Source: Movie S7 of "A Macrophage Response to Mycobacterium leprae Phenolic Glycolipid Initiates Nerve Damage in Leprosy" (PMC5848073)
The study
The authors inject mycobacteria into the spinal cord of transparent, living, anaesthetised zebrafish larvae and image bacteria, macrophages and myelin. They compare Mycobacterium leprae, wild-type M. marinum, and M. marinum engineered to make the M. leprae lipid PGL-1.

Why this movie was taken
It is the wild-type M. marinum recording, the comparator for the other two infections. A double-transgenic mbp:eGFP-CAAX;mpeg1:Brainbow larva, 4 days post-fertilization, received about 100 colony-forming units in the spinal cord and was filmed by time-lapse confocal microscopy. Green: myelinating membrane of glia, shown as the fluorescence image. Red: macrophages, shown as computer-rendered surfaces. Cyan: M. marinum. Single panel; a circle marks the injection site and arrows point out some macrophages. Some green signal may be skin autofluorescence. The printed clock runs from 0:00:00 to about 11:50 (h:min). Scale bar 10 µm.

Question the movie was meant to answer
What do macrophages do, in position, shape and movement, relative to the injected bacteria and the myelin over about 12 h?

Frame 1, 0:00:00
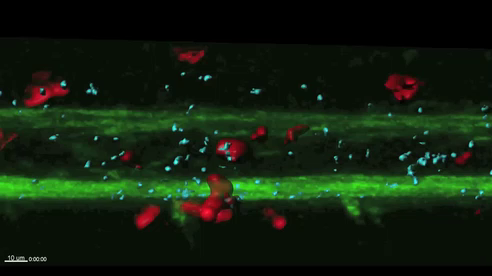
The spinal cord of this larva has recently begun to myelinate. Oligodendrocytes wrap axons in mbp:eGFP-CAAX-labelled membrane to speed conduction, and here that membrane forms two long, continuous tracts. The brighter one is probably ventral, where large early-myelinated axons such as the Mauthner axon run; the short patches below it could be motor-root myelin or skin autofluorescence. The mpeg1-positive cells are macrophages, possibly including microglia, which normally survey tissue and engulf microbes and debris. The experiment asks how they handle wild-type M. marinum, which lacks M. leprae PGL-1, and whether they move on or settle against myelin.

At the start, the bacteria are still dispersed as single rods and small clumps along the tracts, between them and beyond them, and most have no macrophage touching them. About a dozen macrophages or macrophage pieces are already present, so the response has begun or resident cells are nearby. Some have probably taken up bacteria: one above the upper tract holds them in pits in its surface, and a rounded cell between the tracts overlaps a cluster. Rendered surfaces cannot prove internalisation. Several macrophages cluster at the lower tract, one crossing it, yet both tracts look unbroken at this resolution. A single frame cannot show whether these cells are passing or staying.

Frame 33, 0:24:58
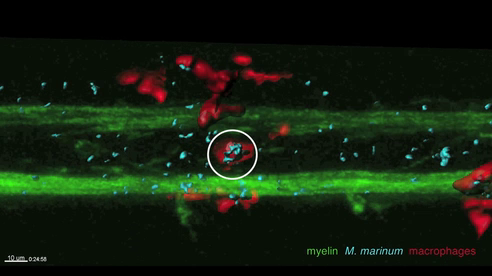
Macrophages are being recruited to the injection site, probably by bacterial and wound signals. At 0:05 an elongated macrophage already spans from the upper tract to beside the site, but it has gone by 0:10. Above the upper tract, rounded cells give way within 5 min to elongated ones that converge from both directions at roughly 3-6 µm/min, and by 0:25 another reaches across that tract toward the site. Others have appeared ventrally, farther along the cord. Scans 5 min apart leave some identities uncertain.

One macrophage stays at the site, overlapping a bacterial clump that has become more compact, which favours uptake and retention. Above the upper tract some bacteria sit in pits in a macrophage's surface, so these cells may be taking them up, although the number of rendered rods there has barely changed. A distant scatter of rods condenses into one clump between 0:10 and 0:15. A small macrophage lies beside it until 0:05, but none is rendered while it gathers; an unlabelled phagocyte, perhaps a neutrophil, or a dim macrophage may have done this.

The macrophage that crossed the lower tract left within 5 min, although others linger beneath it. Both tracts remain continuous, so early contact with myelin has not visibly damaged it.

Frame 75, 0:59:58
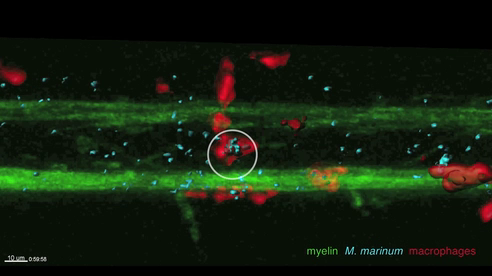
The macrophages have split into two behaviours. Around the injection site they hold station: one keeps the bacterial clump within its outline for the whole 35 min, probably a phagocyte retaining its cargo. From 0:30 a second macrophage body or arm reaches it from the upper tract and stays in contact. Ventral cells linger under the lower tract, spread flat along it. The group above the upper tract thins, leaving an elongated cell pointed at the site.

Elsewhere macrophages patrol. One on the upper tract apparently moves away from the site at about 3-8 µm/min, and others appear on the lower tract and leave within minutes, one overlapping a bacterium. If they have taken it up, infected cells can still travel.

Clearance is slow: many scattered bacteria remain. Macrophages touch the distant clump at 0:30 and again by 0:55, yet it persists, so contact does not ensure uptake. Both tracts stay continuous; macrophage signal overlapping the lower one may only be cells at another depth, and does not show myelin uptake.

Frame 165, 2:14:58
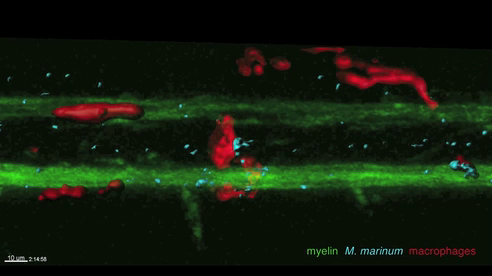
Macrophages pass through the injection site and carry bacteria toward it, while its resident loosens its grip on the clump. One elongated cell touches the resident at 1:25 and has moved on by 1:30. Another approaches between the tracts at about 5 µm/min, stretches over the clump at 1:35, continues past it, and by 1:45 lies on the lower tract about 45 µm beyond. From 2:00 a flattened macrophage leaves the edge of the distant clump with bacterial pieces overlapping it and runs along the lower tract at 5-6 µm/min, reaching the site by 2:15. Macrophages can therefore probably import bacteria as well as collect them in place.

By 2:00 the resident's far lobe has disappeared and the clump sits looser at its edge. The macrophage may have retracted from incompletely engulfed bacteria, though thin membrane could simply escape surface rendering.

Scattered rods thin out above and between the tracts, consistent with gradual uptake, though killing cannot be judged. Small macrophage pieces overlap the distant clump from 1:50, and it then elongates and shifts several micrometres, perhaps being pulled or engulfed. Macrophages persist beneath the lower tract near the site. The myelin remains continuous.

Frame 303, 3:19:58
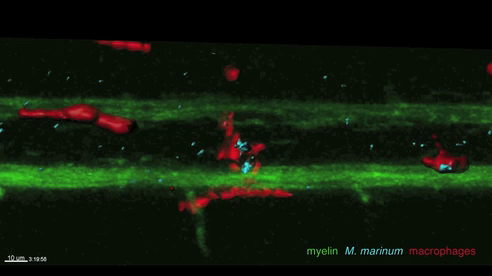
Macrophages are consolidating the infection into fewer, cell-associated clumps. The distant clump has probably been engulfed: a macrophage lies against it at 2:35, encloses it by 2:40 as both shift about 10 µm, and the clump then stays compact within the cell's outline to 3:20, so the earlier contacts may have been early steps in this capture.

At the injection site the resident's far lobe reappears beside the upper clump, though intermittently, so it has not simply lost its bacteria. A second clump gathers by 2:30 at the edge of the lower tract, where the tract-running macrophage arrived, and stays bordered by thin macrophage signal. A dorsal macrophage reaches a thin arm across the upper tract at 2:45, lies beside both clumps at 2:55, and is no longer distinct by 3:10. Another bacterial group moves away from the site along the lower tract, about 85 µm between 2:30 and 3:05, near 2.5 µm/min, and leaves the imaged field. M. marinum does not swim, and only at 2:45 does a macrophage lie against it, so an unlabelled or dim phagocyte may carry it.

Ventral macrophages spread into a nearly continuous strip about 45 µm long beneath the lower tract. The upper-tract patroller returns toward the site at roughly 5 µm/min. Both tracts remain continuous despite this sustained contact.

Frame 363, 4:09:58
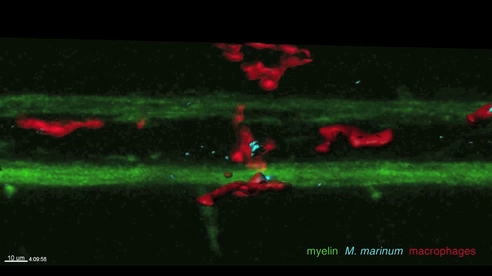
Macrophages are now moving bacteria as well as holding them. The cell around the distant clump stretches toward the upper tract and, between 3:35 and 3:45, carries the clump about 20 µm, near 2 µm/min. Cell and cargo moving together strengthens the case for engulfment and shows that an infected macrophage remains mobile.

At the injection site, the resident keeps the upper clump, but the lower one was not stably held: it elongates at 3:35, shrinks and breaks up by 3:45, then small pieces lie across the lower tract. By 4:10 some gather beside a bulge that a ventral macrophage pushes into the tract, perhaps a handover between phagocytes.

The upper-tract patroller passes the site at up to about 5 µm/min, branches between the tracts, reaches an arm to the upper clump at 4:00, then leaves it behind. A ventral cell briefly extends along the root-like patch and withdraws. Dorsal macrophages regroup. Both tracts remain continuous.

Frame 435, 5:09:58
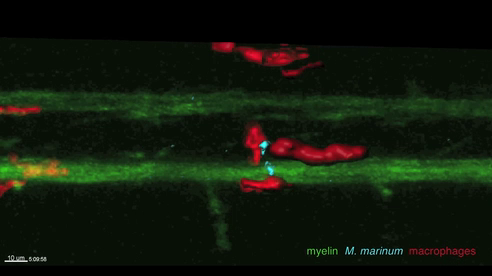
The resident macrophage remains at the injection site while a patroller revisits it without taking its bacteria. The elongated cell, apparently the one that left earlier, touches the resident by 4:25 and covers the upper clump at 4:35-4:40. It retreats about 45 µm by 5:00, then returns at roughly 4 µm/min to touch the clump at 5:10. It is probably sampling bacterial or inflammatory signals rather than engulfing the clump, which persists as the resident shortens into a compact body.

The handover I suggested is not borne out: lower-tract bacteria streak along the tract by 4:30, then regather by 5:10 between the resident and the ventral macrophage, which has contracted to about half its length.

The infected traveller is no longer visible by 4:20 and has probably left the imaged volume. About 90 µm from the site, a branched macrophage crosses the lower tract by 4:50 and lingers at least 20 min. Rods near its tip draw together and move about 25 µm farther from the site between 4:50 and 5:05, leaving the field by 5:10. Most of the way no macrophage encloses them, so they may ride in an unlabelled phagocyte or in thin, unrendered macrophage membrane. Both tracts remain continuous.

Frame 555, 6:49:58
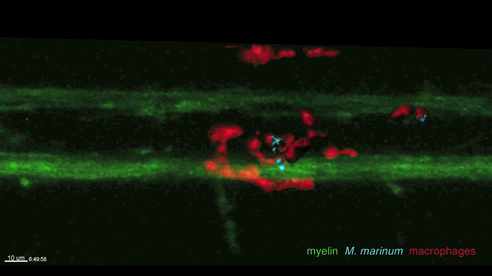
Macrophages are converging on the injection site again, but still not clearing it. The elongated visitor now settles over the resident and upper clump from 5:15 to 6:15, a full hour and far longer than its earlier visits, sending arms first toward the upper tract and then along the cord. By 6:25 it no longer covers the clump, and a branched cell lies about 20 µm away, possibly the same one. The clump remains, looser and ringed by macrophage pieces at 6:50, which suggests incomplete uptake or several phagocytes sharing it.

A second recruit creeps under the lower tract at about 1-2 µm/min and meets the ventral macrophage by 6:15. Together they form a strip beside and across the tract, though surfaces cannot show whether cells fuse. Recruitment is not one-way: from 6:15 another macrophage moves away along the lower tract at about 3 µm/min.

By 6:00 a macrophage nearly 100 µm away carries bacteria at its tip, and by 6:50 a rounded one holds some nearer the site. Either may be the lost traveller, so infected cells may re-enter the imaged volume. Both tracts remain continuous.

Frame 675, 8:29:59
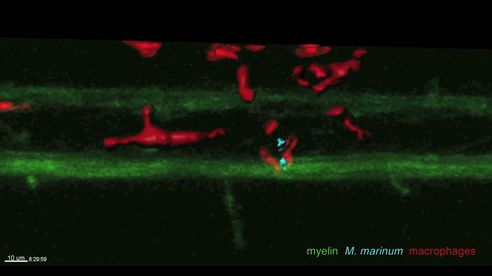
The macrophages that had converged are dispersing, and the long contact beneath the lower tract ends. The strip shrinks by 7:20 to one ventral cell about 30 µm long, which neighbours rejoin briefly, one creeping in along the tract at 7:30-7:40 and one at 8:05. By 8:15 the ventral cell is gone from under the tract and a slender macrophage instead runs from there past both clumps to the upper tract, withdrawing to it by 8:25. This is probably the same cell leaving dorsally, though another crossing at that moment cannot be excluded. After hours of contact the myelin is still continuous, so for at least some cells a long stay is reversible and causes no visible damage.

The macrophage beside the site arches over to the resident at 7:15 and 7:35, lets go of the tract by 7:45 and stretches between the two. It reaches back at 8:05-8:10, then retracts by 8:30 into a branched cell about 55 µm long, probably still surveying.

The resident thins to slender pieces flanking both clumps, so bacteria are retained but not cleared. The distant carrier's bacteria lie without visible macrophage at 7:05 and are gone by 7:10; dim membrane or departure from the volume could explain this. By 8:30 more macrophages gather dorsally, one reaching the upper tract, perhaps renewed recruitment.

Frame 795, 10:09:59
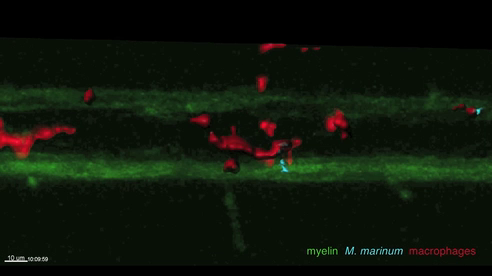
Another wave of macrophages samples the injection site without removing its bacteria, supporting the renewed recruitment I suggested. At 8:35-8:40 a dorsal cell spans from the upper tract to the site, by 8:50 it has drawn down over the clumps, and by 9:00 a macrophage about 30 µm long, probably the same one, lies along the lower tract. It leaves along the tract by 9:25. Both clumps reappear beside the slender resident, so passing over bacteria did not mean engulfing them. A branched macrophage between the tracts, probably that cell again, turns back, and by 10:10 it covers the upper clump while the lower one stays exposed on the myelin tract.

Bacteria also cross the field quickly without a rendered carrier. A clump about 85 µm from the site at 9:45 passes the site by 9:55 and lies about 60 µm beyond it at 10:00, roughly 140 µm in 15 min or 9 µm/min if it is one group, then disappears. M. marinum does not swim, so an unlabelled motile cell is likely, perhaps a neutrophil, which on the larval heart outpaces macrophages (PMC7604347); drift in cord fluid is an alternative. The macrophage about 90 µm away that carries bacteria at its tip from 9:15 still holds some at 10:10, so it is probably not that carrier.

The earlier surveying cell moves away along the cord. Both tracts remain continuous.

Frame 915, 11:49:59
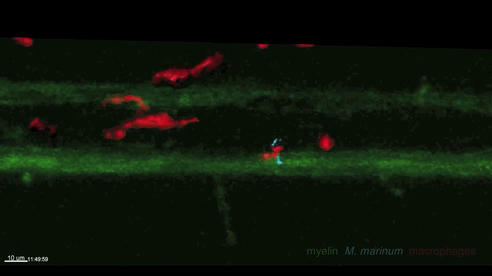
A macrophage makes one last broad contact with the injected bacteria, then leaves them behind. The branched visitor uncovers the upper clump at 10:20, covers it again from 10:25 to 10:45, and at 10:40 sends an arm over the lower clump too. By 10:50 both clumps are exposed again beside the slender resident, so even covering both did not clear them.

The visitor stretches up to the upper tract at 10:45, and a macrophage about 50 µm long, probably the same cell, lies along that tract from 10:50. It slides about 30 µm from the clumps by 11:00, then its leading tip advances again at roughly 2.4 µm/min until 11:10. At 11:20 it drops between the tracts and an arm meets the resident at the clump's edge without covering the bacteria; by 11:30 it has drawn back, one end touching the lower tract. Repeated brief visits look like surveillance rather than clearance. Dorsal cells thin out, then return. The distant carrier is gone after 10:20, probably out of the imaged volume.

After nearly 12 h, small resident pieces still flank two persistent clumps while most other macrophages come and go. Both tracts remain continuous, so in this larva macrophage contact has caused no visible myelin break, though finer damage could be missed.

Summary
Oligodendrocytes wrap spinal axons in the mbp-labelled myelin tracts, while macrophages survey the tissue and gather bacteria. At 0:00 M. marinum lies scattered as rods and small clumps, and macrophages are already present; one reaches the site by 0:05 and more converge by 0:25. By 1:00 one resident stays at the injection site while others patrol at roughly 3-8 µm/min. Rendered bacteria fall to about a tenth of their starting area by 4:00, probably through uptake, export from the imaged volume or both, though fading may hide faint rods. A macrophage brings bacterial pieces along the lower tract to the site by 2:15. Another encloses a distant clump by 2:40, carries it about 20 µm between 3:35 and 3:45, and is last seen with it at 4:10. Ventral macrophages flatten beneath the lower tract for hours, until about 8:15, and another lies along it from about 8:50 to 9:25. Visitors cover the injected clumps at 5:15-6:15, 8:35-8:50 and, with a gap, 10:10-10:45, then leave them behind. At 11:50 small resident pieces still flank two clumps. Both tracts remain continuous; they dim by about half along their whole length, probably through bleaching or changing depth.

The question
The movie answers partly. Macrophages are mostly mobile, elongated or branched, and they alternate between visiting the bacteria and patrolling (2:15, 4:10, 8:30, 11:50). One apparent resident stays at the injection site and shrinks to slender pieces, while others touch, cover or carry bacteria. Most myelin contacts are brief; ventral contact lasts hours but ends by about 8:15, and a later stay lasts about half an hour, with no visible break in either tract. Macrophages therefore do not generally settle on myelin here. Surface rendering cannot prove engulfment, identity is uncertain between scans, and fine myelin injury could be missed. One larva without the other infections cannot test the effect of PGL-1.

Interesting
1. Bacteria condense or move with little or no rendered macrophage (0:15, 2:30-3:05, 4:50-5:05, 9:45-10:00). The last group crosses about 140 µm in 15 min, passing the site at about 9 µm/min. M. marinum does not swim, so neutrophils or dim macrophages may carry it; neutrophils are recruited to M. marinum in the larval tail fin (PMC9890051). I am fairly confident of the movement, less so of the carrier. A neutrophil reporter plus raw macrophage fluorescence would test this.

2. The injected clumps outlast repeated macrophage coverage (5:15-6:15, 8:35-8:50, 10:10-10:45). Visitors may sample bacteria already held by the resident, or fail to engulf them. The persistence is clear; the cause is not. Membrane-labelled macrophages, a phagosome-acidification sensor and correlative electron microscopy could distinguish these.

3. Macrophages move bacteria in both directions: one runs to the injection site with bacterial pieces (2:00-2:15), another carries a clump along the cord and is lost after 4:10, and a third apparent carrier is gone after 10:20. Infected cells might spread bacteria as well as consolidate them. Transport is fairly convincing, but dissemination is a guess. Photoconverting carriers and following them through a larger volume, with bacterial counts at distant sites, would test it.

